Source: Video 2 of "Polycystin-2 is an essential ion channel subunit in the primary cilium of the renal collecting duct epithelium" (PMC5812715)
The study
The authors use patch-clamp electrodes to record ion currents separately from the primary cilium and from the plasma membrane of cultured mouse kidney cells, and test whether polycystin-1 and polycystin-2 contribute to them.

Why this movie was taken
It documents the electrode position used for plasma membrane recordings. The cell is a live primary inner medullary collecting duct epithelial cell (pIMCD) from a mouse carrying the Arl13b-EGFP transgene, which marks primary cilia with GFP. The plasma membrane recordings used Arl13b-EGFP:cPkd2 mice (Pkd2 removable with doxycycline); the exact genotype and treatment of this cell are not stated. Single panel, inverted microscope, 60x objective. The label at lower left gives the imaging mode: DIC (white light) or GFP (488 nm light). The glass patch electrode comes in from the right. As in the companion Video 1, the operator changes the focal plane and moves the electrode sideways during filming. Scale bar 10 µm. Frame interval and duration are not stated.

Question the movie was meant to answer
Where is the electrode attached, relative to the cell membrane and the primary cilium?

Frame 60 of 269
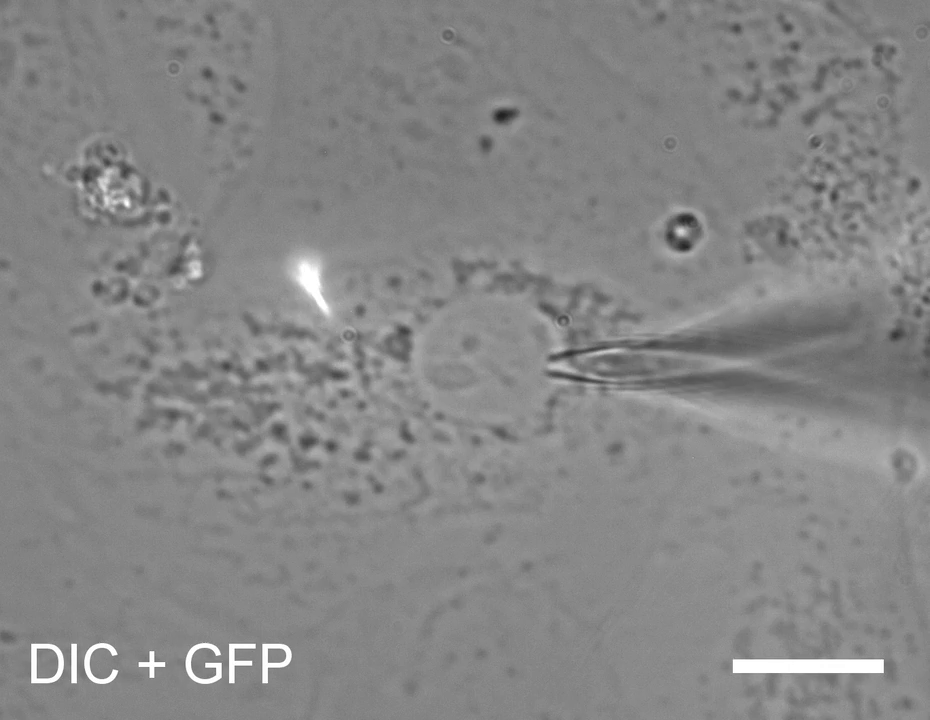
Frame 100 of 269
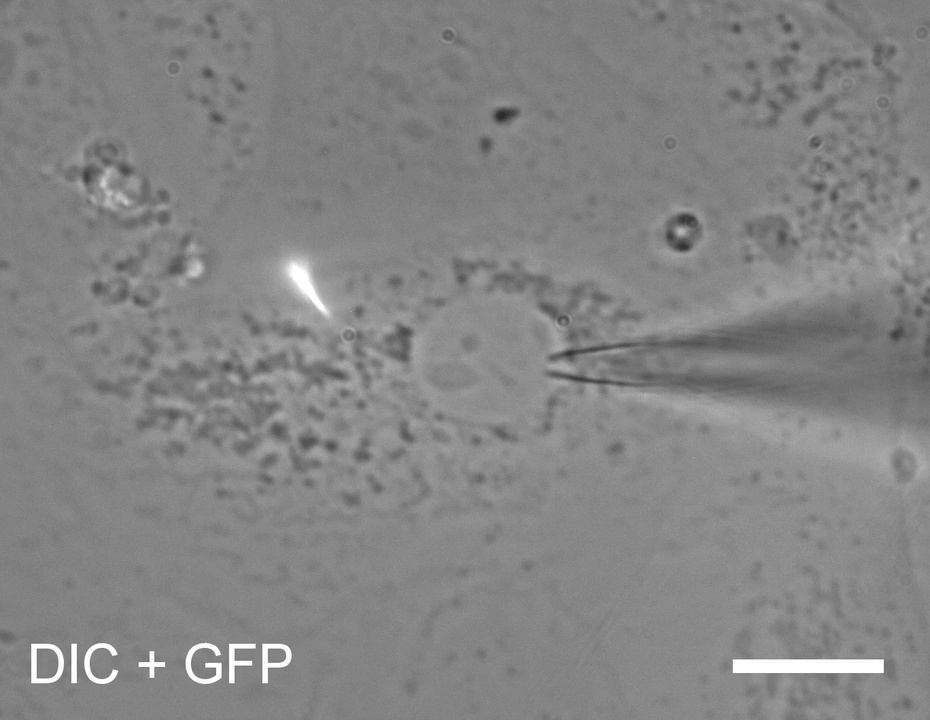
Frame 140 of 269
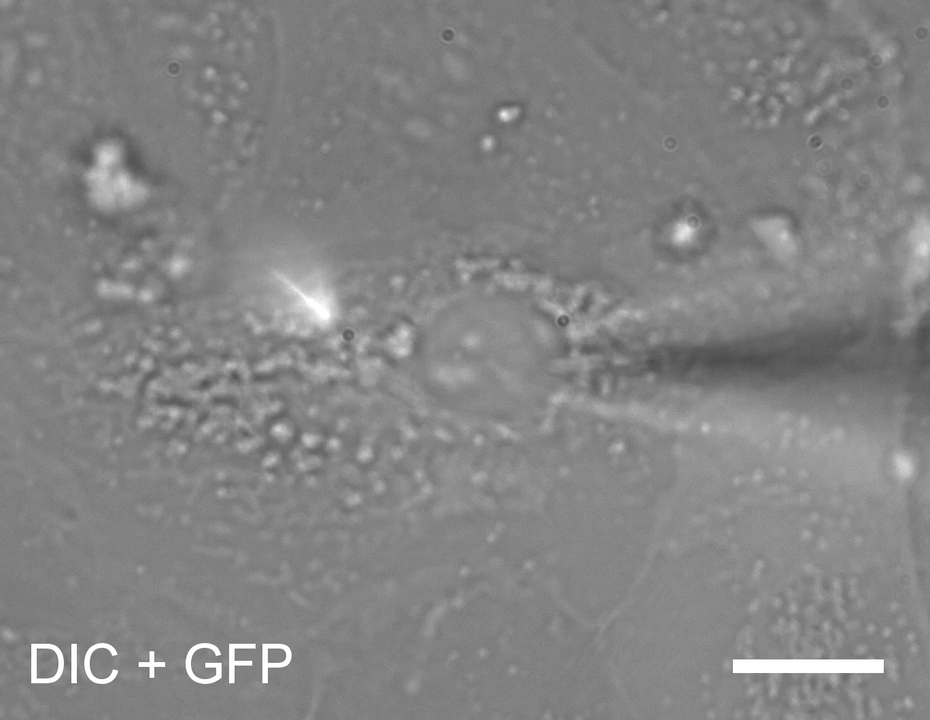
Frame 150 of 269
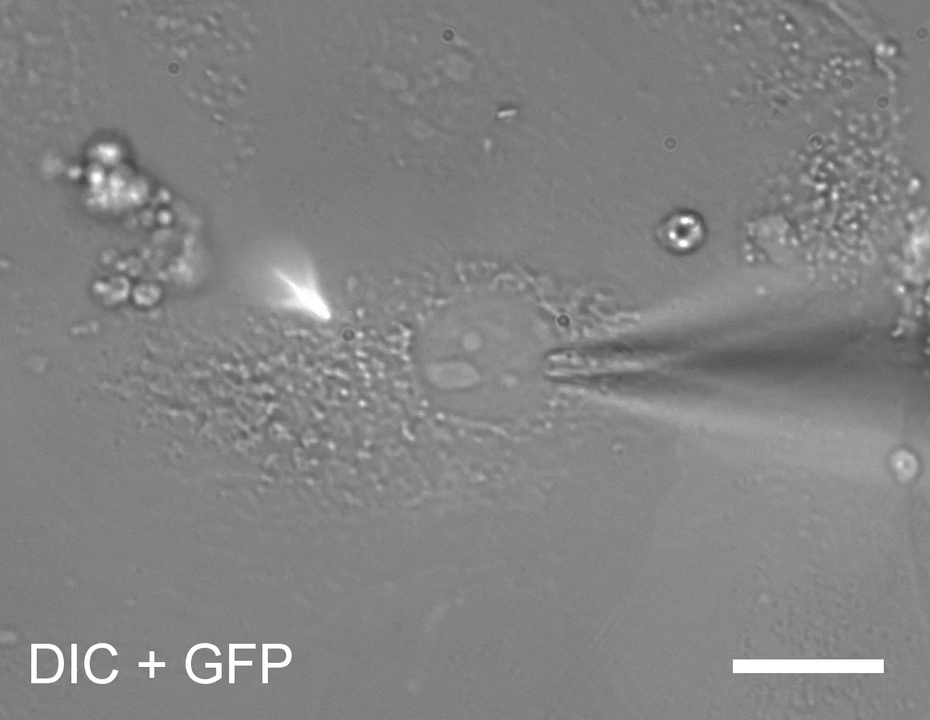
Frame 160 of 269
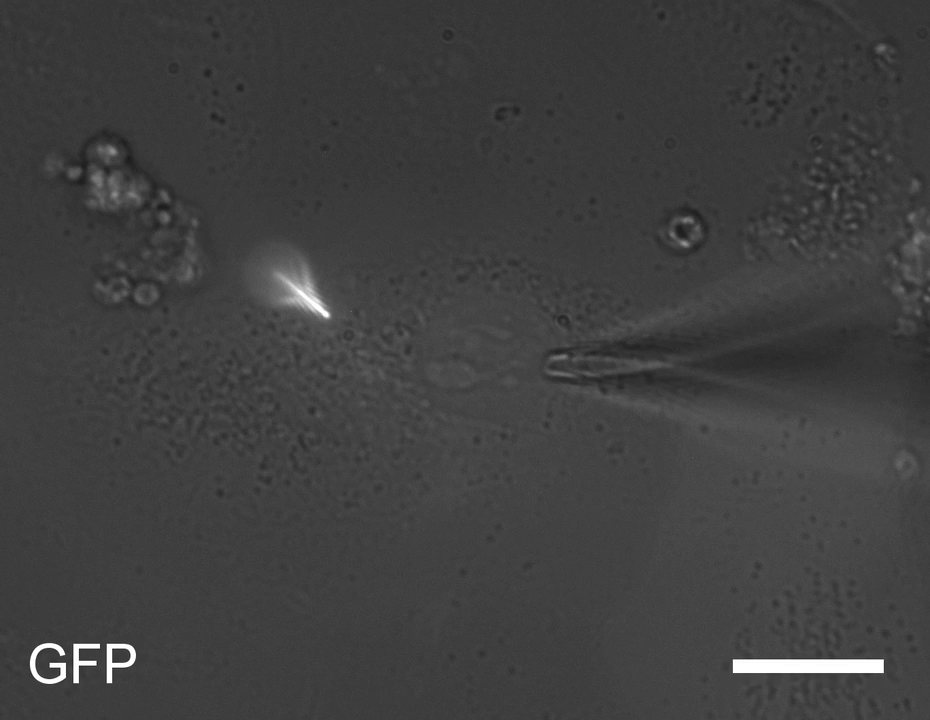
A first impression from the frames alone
The cilium swings to a new direction about a fixed base and never swings back. Seen: the shaft keeps one direction in frames 20-60, then turns through frames 93-150 by roughly 20° and slightly further by frame 250, with its base in place. The best control is the pair of high focal planes, frames 86-93 and frame 210. In both the distal end is compact and the base blurred, yet the directions differ clearly, so refocusing cannot explain the turn. The nucleus, granules and pipette do not shift. No sampled frame shows a return. Established: primary cilia deflected by flow can pivot at the base and tend to recoil when flow stops. Inference: a one-way turn without recoil suggests sustained medium movement, a slow turn of the basal body by the cell cortex, or the shaft settling into a new resting position. A brief disturbance is less likely.

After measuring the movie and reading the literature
An unpatched kidney cilium turns about its base
In one filmed kidney cell, the untouched primary cilium really did turn by about 23 degrees and later about 8 more around a nearly fixed base, then swung slightly back, but whether fluid or the cell itself moved it was not tested, and both are already described for such cilia.

A primary cilium is anchored by a basal body that is not rigidly clamped, so the shaft can pivot when fluid pushes it or when the cell moves its base. Video 2 was made to show that an electrode sits on the cell membrane and not on the cilium. The question is whether the untouched cilium turns during filming. The cause of any turn cannot be tested here: there is no clock, flow tracer, base marker, drug or unpatched control.

The turn itself is seen, in 1 of 1 cilium. The movie contains only 27 different pictures, each held for about ten frames. The shaft points about 63° above horizontal in the first five GFP images measured, turns to about 40° by frame 150, holds there for eight images, then reaches about 32° at frame 256. The last picture reverses by 3-5°, so 'never swings back' is wrong.

Refocusing does not explain the main turn. During the plateau the focus travels along the cilium and the direction varies by 2.4°. At near-matched high planes it differs by about 20°, and the overlay shows two separate shafts. At frames 66 and 106, which share bright-field focus, granules, debris and pipette neither shift nor rotate, while the cilium moved 8.6°. Only that part of the turn has a strict cell control. The second, 8° step coincides with focusing down and is less secure. Early pictures are saturated.

There is no clean repeat in the two other movies opened. In Video 1 the electrode drags the cilium through more than 50°, which shows that the measurement works. In Video 3 a free cilium changes by about 14° and partly returns, but its cell also shifts and rotates slightly.

The cause is inferred. Bath fluid movement is the simplest account, because it explains a straight lever, steps and partial reversal. The laboratory used a perfusion system, but nothing says it was running. A base moved by the cell cortex fits nearly as well. The first reader's exclusion of a brief disturbance is not secure, since frame times are unknown.

The paper's searched text, Figure 7 and its first supplement do not mention the turn. The behaviour is known: flow rotates cilia as rigid bodies and they may settle in a new configuration, and actomyosin-driven basal body motion is described. The most direct source, Battle et al. 2015, could not be opened. This is a sound observation of a known behaviour, with little new biology.

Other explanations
1. Active, cortex-driven basal body motion. For: slow, stepwise, base-centred motion with a still cell; actomyosin-driven basal body motion is reported. Against: no direct evidence here, no base marker. About 0.33.
2. Response to the electrode, dialysis or 488 nm light. For: the turn follows GFP excitation, and an electrode is present in Videos 2 and 3. Against: five GFP images pass without a turn, and no shift of cell or pipette from 66 to 106. No unlit or unpatched control. About 0.10.
3. Refocusing, lateral image shift or a curved cilium. For: focus changes throughout, and the second step coincides with focusing down. Against: azimuth constant to 2.4° through the 156-226 sweep and about 20° apart at near-matched planes. About 0.03 for the main turn.
4. Spliced or reordered frames. Against: image brightness falls from about 135 to 131 across DIC+GFP (a rise only at frames 21-33) and azimuth is continuous across the lamp switch at 150-170. About 0.02.
5. Self-powered movement as in beta-cell cilia. Against: no repeated sweep seen. About 0.02.

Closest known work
Nearest opened: PMC3555858 (meeting abstract, Jacobs et al. 2012): flow makes primary cilia bend, rotate as rigid bodies or hinge; afterwards they return slowly or to a different configuration. Same: pivot and incomplete return. Differs: controlled flow, 3D confocal at 3 Hz. Left as new: only one more instance, in a pIMCD cell under whole-cell patch, with unknown cause.
PMC7105448 (opened passages): actomyosin-driven stochastic basal body motion contributes to tip motion. Differs: optical-trap fluctuations.
Battle et al. 2015, PNAS, 'Intracellular and extracellular forces drive primary cilia movement' (PMC4321243): tried, not in the open collection; known only through title and citations. Probably the closest primary source.
PMC10235904 (opened passages): cites Ott and Lippincott-Schwartz 2012 for movement of MDCK primary cilia; that paper (PMC3690948) not available.
PMC9540379 (opened passages): beta-cell primary cilia sweep irregularly over 20-30 s; differs, repeated and metabolism-dependent.
PMC8552149 (opened passages): review of models with base rotation.
PMC3443787 (Young et al. 2012): tried, not available.

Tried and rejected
Principal-axis angle of the bright blob: same trend but distorted by halo in saturated low-focus images (57.3° at frame 120), so the ridge fit was used. Registration between different focal levels gives low correlations, so only 66/106 is relied on for the cell control. Pipette shifts of 7-8 px at frame 95 lie along the pipette axis and may be defocus or a brief move; not interpreted. Tip position in Video 3 depends on focus, so only shaft angle was used. First registration script failed on a library argument.

